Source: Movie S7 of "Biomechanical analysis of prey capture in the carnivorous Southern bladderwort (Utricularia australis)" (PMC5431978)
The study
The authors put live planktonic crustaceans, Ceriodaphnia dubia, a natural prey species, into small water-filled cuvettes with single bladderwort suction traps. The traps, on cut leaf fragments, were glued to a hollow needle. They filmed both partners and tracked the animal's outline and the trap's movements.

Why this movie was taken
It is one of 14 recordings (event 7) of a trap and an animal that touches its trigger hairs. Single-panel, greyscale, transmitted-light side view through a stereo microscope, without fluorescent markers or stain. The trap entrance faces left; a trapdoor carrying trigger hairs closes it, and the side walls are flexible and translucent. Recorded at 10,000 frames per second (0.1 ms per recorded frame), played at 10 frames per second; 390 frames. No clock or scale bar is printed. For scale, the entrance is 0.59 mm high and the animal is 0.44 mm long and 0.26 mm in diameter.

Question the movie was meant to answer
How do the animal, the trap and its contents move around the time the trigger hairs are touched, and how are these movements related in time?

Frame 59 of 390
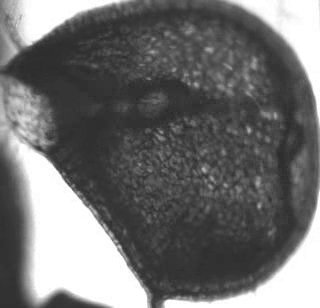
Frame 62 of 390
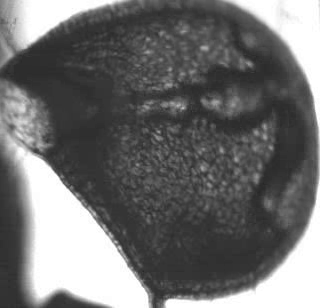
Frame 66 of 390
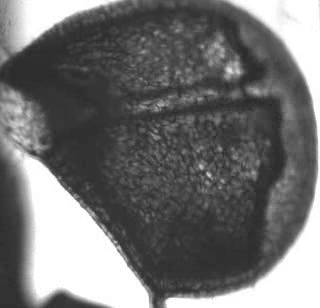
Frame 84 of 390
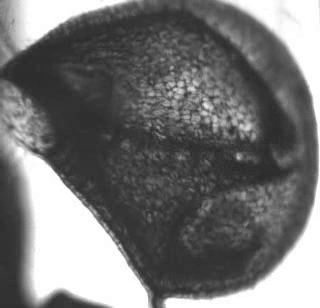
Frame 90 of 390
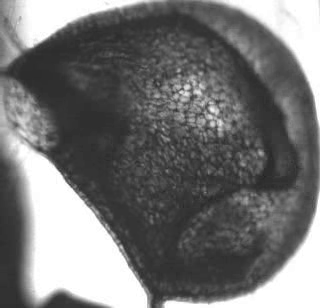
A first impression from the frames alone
Side wall passes through several short-lived folded shapes whose folds travel and merge. In the frames, two nearly straight parallel creases span the midline at 62-67 and meet the rear band. They come together at 78-90, and a pointed corner toward the back wall at 95 is blunted by 100. Cells stay with the trap while the creases pass. The pace is uneven, with slow drift and then jumps. Inference: the wall steps through metastable creased states, and paired folds annihilate to lower bending energy. This would put a damped multi-step relaxation after the fast suction. A rival reading is that creases on the near and far walls are superimposed and the two walls recoil out of step.

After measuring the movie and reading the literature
Moving "wall creases" are water edges in air
The dark lines that sweep across this bladderwort trap as it fires are best read as the edges of a water jet and of trapped air inside a mostly air-filled trap, not folds of its wall, and the paper already reports that air and that jet.

A bladderwort trap stores energy in sucked-in side walls and, when touched, gulps water and prey. The first reader saw dark lines cross the side wall in Movie S7 and proposed that the wall passes through short-lived creased shapes whose folds merge.

What could not be tested comes first: there is no depth view, so wall and contents cannot be separated directly, and wall cells could not be followed through the firing itself.

The lines are real: dark bands in the interior rise from 0.1-0.2% of pixels to 6-8% and mostly vanish, apart from a rear rim. A pointed corner is blunted over about 1.2-1.4 ms once the trap's swing is removed. Other parts fail. At mid-trap the gap between the lines widens from 22 to 33 px between frames 66 and 80, and the upper line accelerates smoothly without steps; a late merger at the rear is not excluded.

The explanation differs. From frame 52, before the reader's window, a dark-fronted tongue shoots from the entrance to the rear wall in 0.4 ms, roughly 2.7 m/s (scale from Figure 2). The paper plots prey at up to 4 m/s in this event. Meanwhile most wall cells stay put: 35 of 46 reliable patches move 2 px or less vertically while the upper line crosses 26-39 px; 11 move more. In S5 this test is good early (36 of 42), then fails by frames 90-100 (11 of 42). Since a rolling fold can also leave cells behind, still cells support the reading without settling it.

The comparison is stronger, though small. Free lines and a final rounded pocket appear in 2 of 2 air-filled traps (S7, S5) and in 0 of 4 mainly water-filled events from three traps (S1, S4, S6, S10). S4 and S10 show small bubbles with similar dark rims that become round again. The authors name exactly S5 and S7 as air-filled and say a jet crosses the S7 trap and splashes.

So the paired creases are best read as the sides of a water column in air, the rear band as splashed water, and the rim as the edge of the remaining air (about 96%; creasing about 2%). Surface tension as the cause of rounding, and prey inside the lens at frames 59-62, are inferred.

The nearest paper is the source itself. Its Figures 1-3 and supplementary Figures S4-S5 plot no wall or interface motion. Only the later movement and rounding of the water edges is left undescribed, in one event with a looser parallel, and it is expected physics of little biological weight.

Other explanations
1. Metastable wall creases that annihilate (first reader), about 2%. For: sharp lines, stable end rim; a rolling fold can leave cells behind, so still cells alone do not exclude it. Against: the tongue grows out of the entrance, no plateaus or closing pair, absent in 0 of 4 water-filled firings.
2. Near-wall and far-wall creases recoiling out of step, about 1%. No depth map, so not directly tested; it does not predict a tongue from the mouth.
3. Codec, focus or display artefact, under 1%: lines run smoothly through the 12-frame spikes and recur in S5.
4. Real wall relaxation under the interfaces, changing cell focus and brightness: likely also true, but untested (tracking across the firing failed) and not the source of the lines.

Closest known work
Nearest: PMC5431978 (source, opened): same movie, air-filled trap, jet and splash. Left over: only the later movement and rounding of the air-water edges.
PMC4717191 (opened, passages): traps fired in air aspirate bubbles that can short-circuit deflation; concave walls relax after firing. No jet through air or travelling folds in the passages returned.
PMC3103537 (opened, passages): spontaneous firing, slow exponential deflation; accidental triggering in transfer usually draws in an air bubble. No interface dynamics in the passages returned.
PMC9811641 (abstract only): jets into capillary bridges form and collapse cavities; related physics, opposite geometry.
PMC5608911 (abstract only): trap and door movement in 19 species.

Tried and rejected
A Hessian dark-ridge detector missed visible lines and was discarded; a second crashed. The black top-hat used instead detects the known bubbles in S4 and S10, but also rises to 3.6-4.6% in lower boxes there, where prey or bubbles enter, and to 0.2-0.3% in S1 and S6; absence therefore rests on the sheets. An automatic jet-front detector saturated at the rear edge, so tips were read by eye. Line tracking after about frame 82 was not used. Cell tracking from frame 44 across the firing failed (correlations to 0.2). The rim at row 160 disagreed between two detectors before frame 96 (293 against 270 at frame 92), so only 96 onward is used; my first estimate of 0.8 ms for rounding was withdrawn because the trap was swinging. The S5 cell test at 90-100 did not support still cells (11 of 42).

